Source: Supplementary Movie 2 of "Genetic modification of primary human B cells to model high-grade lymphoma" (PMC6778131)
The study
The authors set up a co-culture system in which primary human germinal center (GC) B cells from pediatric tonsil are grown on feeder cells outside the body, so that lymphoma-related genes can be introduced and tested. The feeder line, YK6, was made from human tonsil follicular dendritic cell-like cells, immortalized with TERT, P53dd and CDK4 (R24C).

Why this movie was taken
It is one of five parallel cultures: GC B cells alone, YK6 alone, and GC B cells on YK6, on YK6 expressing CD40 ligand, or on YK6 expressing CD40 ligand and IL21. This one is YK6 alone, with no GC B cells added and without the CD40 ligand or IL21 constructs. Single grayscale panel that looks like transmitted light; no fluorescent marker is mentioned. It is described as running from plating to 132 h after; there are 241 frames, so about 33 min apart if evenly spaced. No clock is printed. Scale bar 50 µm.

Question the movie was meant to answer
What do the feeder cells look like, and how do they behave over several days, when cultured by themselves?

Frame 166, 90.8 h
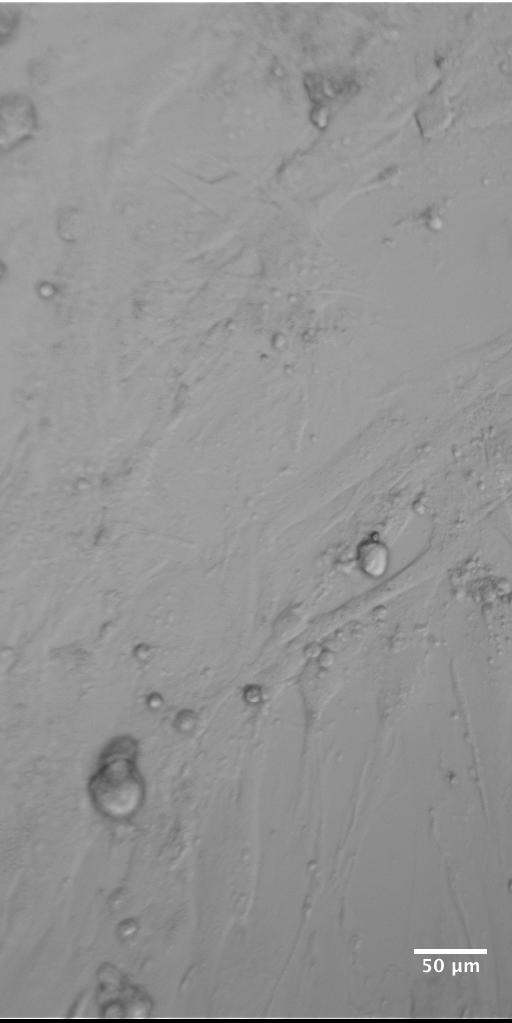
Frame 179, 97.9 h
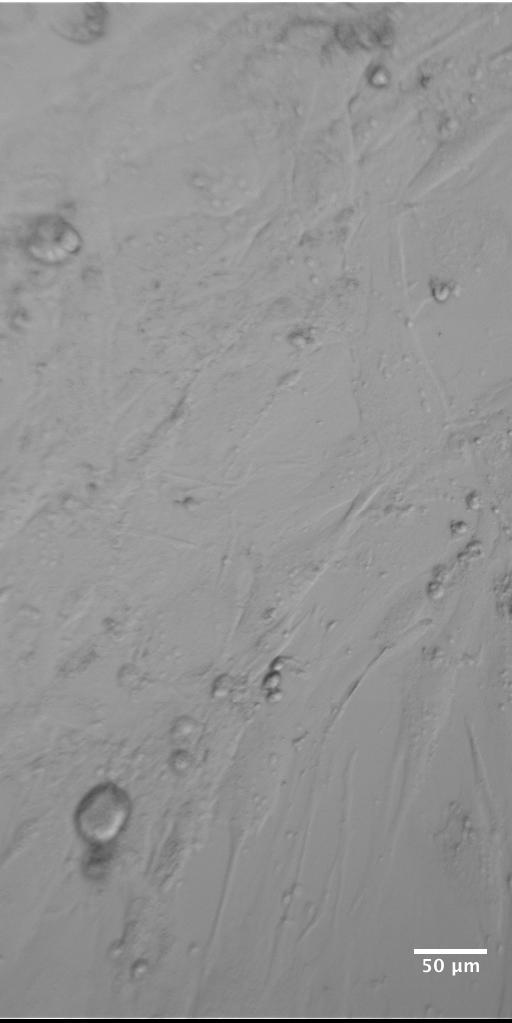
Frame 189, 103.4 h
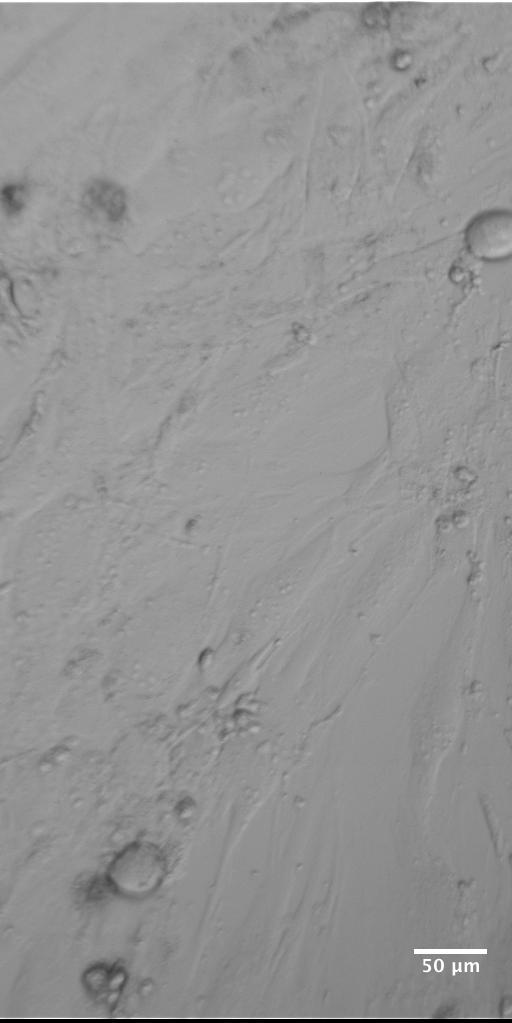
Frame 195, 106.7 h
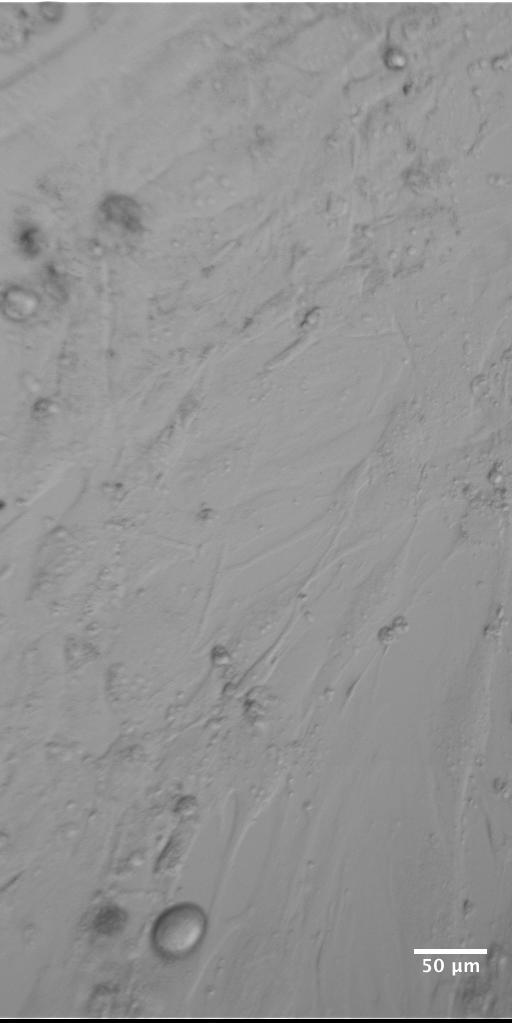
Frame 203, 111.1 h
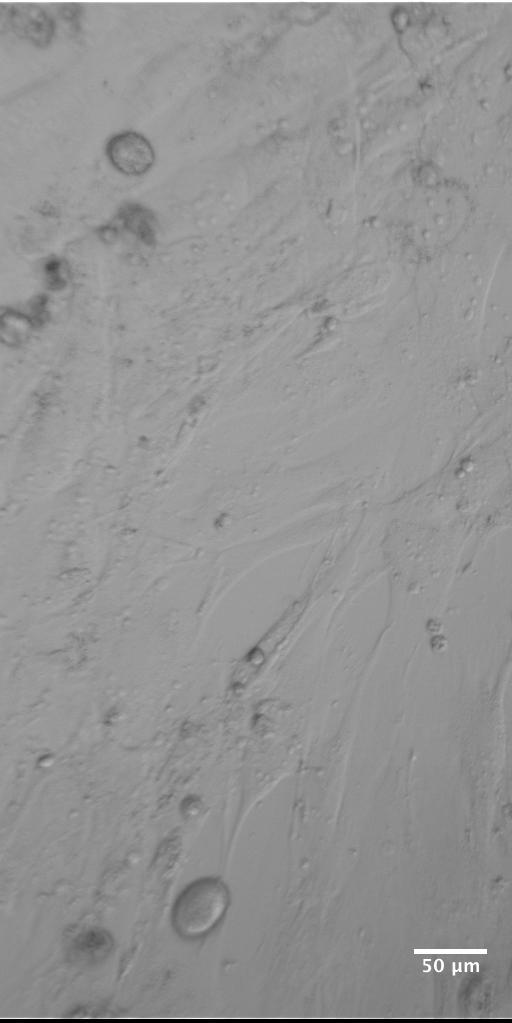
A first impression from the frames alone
A feeder stays round and mobile for nearly 30 h, then shrinks, blebs and respreads within about two hours. Seen: a sphere about 40 µm across, first present at 86.9 h, travels across the layer, leaves its neighbouring lobe, alternates between round and oval, looks smaller by 115.0 h, blebs at 115.5 h and is a pointed spindle at 117.7 h. Known: mitotic rounding in adherent cells usually lasts about an hour or two, and stalled mitosis can end in slippage without chromosome separation. Inference: the ending (blebbing, then flattening) matches the exit of the brief mitotic-like roundings in this same culture better than simple re-attachment, so slippage after very long arrest is possible. The alternative is a loose, anoikis-resistant feeder that regained adhesion, which P53dd might help it survive. Either would be a notable property of a feeder line.

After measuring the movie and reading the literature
Feeder cell stays round a day, then respreads
One large feeder cell balls up, stays round for at least about 21 hours (probably 28), then bubbles at its surface and a flat cell appears in its place; a stalled division after irradiation is a possible but untested cause.

Tests that the cause needs come first: there is no DNA, spindle or cyclin label, no ploidy, and no unirradiated control, and the paper does not say whether this YK6-alone culture was irradiated. So the cause is untested. A second measurement also went against the finding: the cell does not shrink in a special way before it exits. It is about 40 µm wide at frame 208 and 33 µm at 210, but it was already 33 µm at frame 200.

What is seen is one cell. Nothing round lies below the granular lobe at frames 157-158; a sphere with retraction fibres is there at 159. From 172 to 210, about 21 h, it looks like one object, changing between round and oval and moving off its neighbour. From 159 to 171 it overlaps the lobe, so 28 h is probable only. Field drift is too small to explain the travel. It blebs at 211-213 and a spindle lies there by 215. Whether one or two cells follow is unresolved.

Is it alone? Four cells were followed through long round periods: this one, another in Movie 2 for about 12 h, one in Movie 3 seen in every frame for about 10 h, and one in Movie 4 for about 9 h. Only the first reached a day. A bleb-then-flat ending is seen in the target and is probable in the Movie 3 cell; the other Movie 2 sphere blebs and vanishes. Short roundings of about an hour also occur. Movie 5 has large round cells, not timed. My automatic count was crude, with hits even in Movie 1, and supports neither a wave nor a clean control. I scored no divisions, so I do not claim that they are absent.

The first reader did not have the 30 Gy treatment of the co-culture feeders. YK6 carry dominant-negative p53 and active CDK4, and without irradiation they multiply for months. U2OS cells with dominant-negative p53 and a damage signal average 12.5 h in mitosis, irradiated p53-mutant mouse fibroblasts show mitotic catastrophe, and Ras-stressed fibroblasts slip out of long arrest. A stalled mitosis after irradiation is therefore my leading inference, about 0.5. A damaged cell that lost and regained its grip is about 0.3, and the travel favours it.

The paper does not describe rounded feeders. What is left as new is one feeder cell with a 21-28 h round period: a new case of a known kind, of modest interest. A DNA label in irradiated and unirradiated YK6 would decide it.

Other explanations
1. Damaged, weakly attached interphase cell that rounded and later re-attached: about 0.3. For: travel, contact with debris, size changes. Against: rounding within one frame with retraction fibres; bleb-then-flat ending also probable in 1 Movie 3 cell.
2. Two cells joined in one track during the overlap at frames 159-171: about 0.1; frames 172-210 still give about 21 h.
3. The round cell died at 211-213 and the spindle is another cell: about 0.1. Frames 213-215 look continuous, but 33 min sampling does not exclude it; other Movie 2 spheres bleb and vanish without visible respreading.
Engulfment of the lobe: lobe separate again by frame 173; overlap in projection suffices. Drift or splicing at this event: not supported.

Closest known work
Nearest opened: PMC3154265 (passages). U2OS with dominant-negative p53 and a DNA-damage signal round up in mitosis for 12.5 h on average, distorted repeatedly. Same: p53DD, label-free time-lapse, long round hold. Differs: inactivated AAV as trigger, cells die, mitosis shown by other stains.
PMC1479380 (passages): 10 Gy, p53-mutant mouse fibroblasts, G2 delay then mitotic catastrophe; fixed cells and flow cytometry, no round time per cell.
PMC4562906 (passages): human fibroblasts under oncogenic Ras, long arrest, vigorous movement, slippage, survival; nuclei labelled.
Abstracts only, not opened: PMC9520339, PMC2834648, PMC7215480, PMC3634426.
Left as new: one tonsil stromal feeder cell with a 21-28 h round period followed by probable respreading; cause untested.

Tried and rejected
Wrong-seed tracker locked on background, discarded. Checks returned no output. Size in a check merged with the lobe; repeated by edge profiles, which removed the shrinkage claim. Automatic round-cell count was not validated against hand counts, mixes in B-cell clumps, gives hits in Movie 1 and already 1.4-3.6 per frame in the first 22 h of Movies 3-5, so it supports no wave or control claim. My earlier statements of a wave from 40 h and of no division are withdrawn.

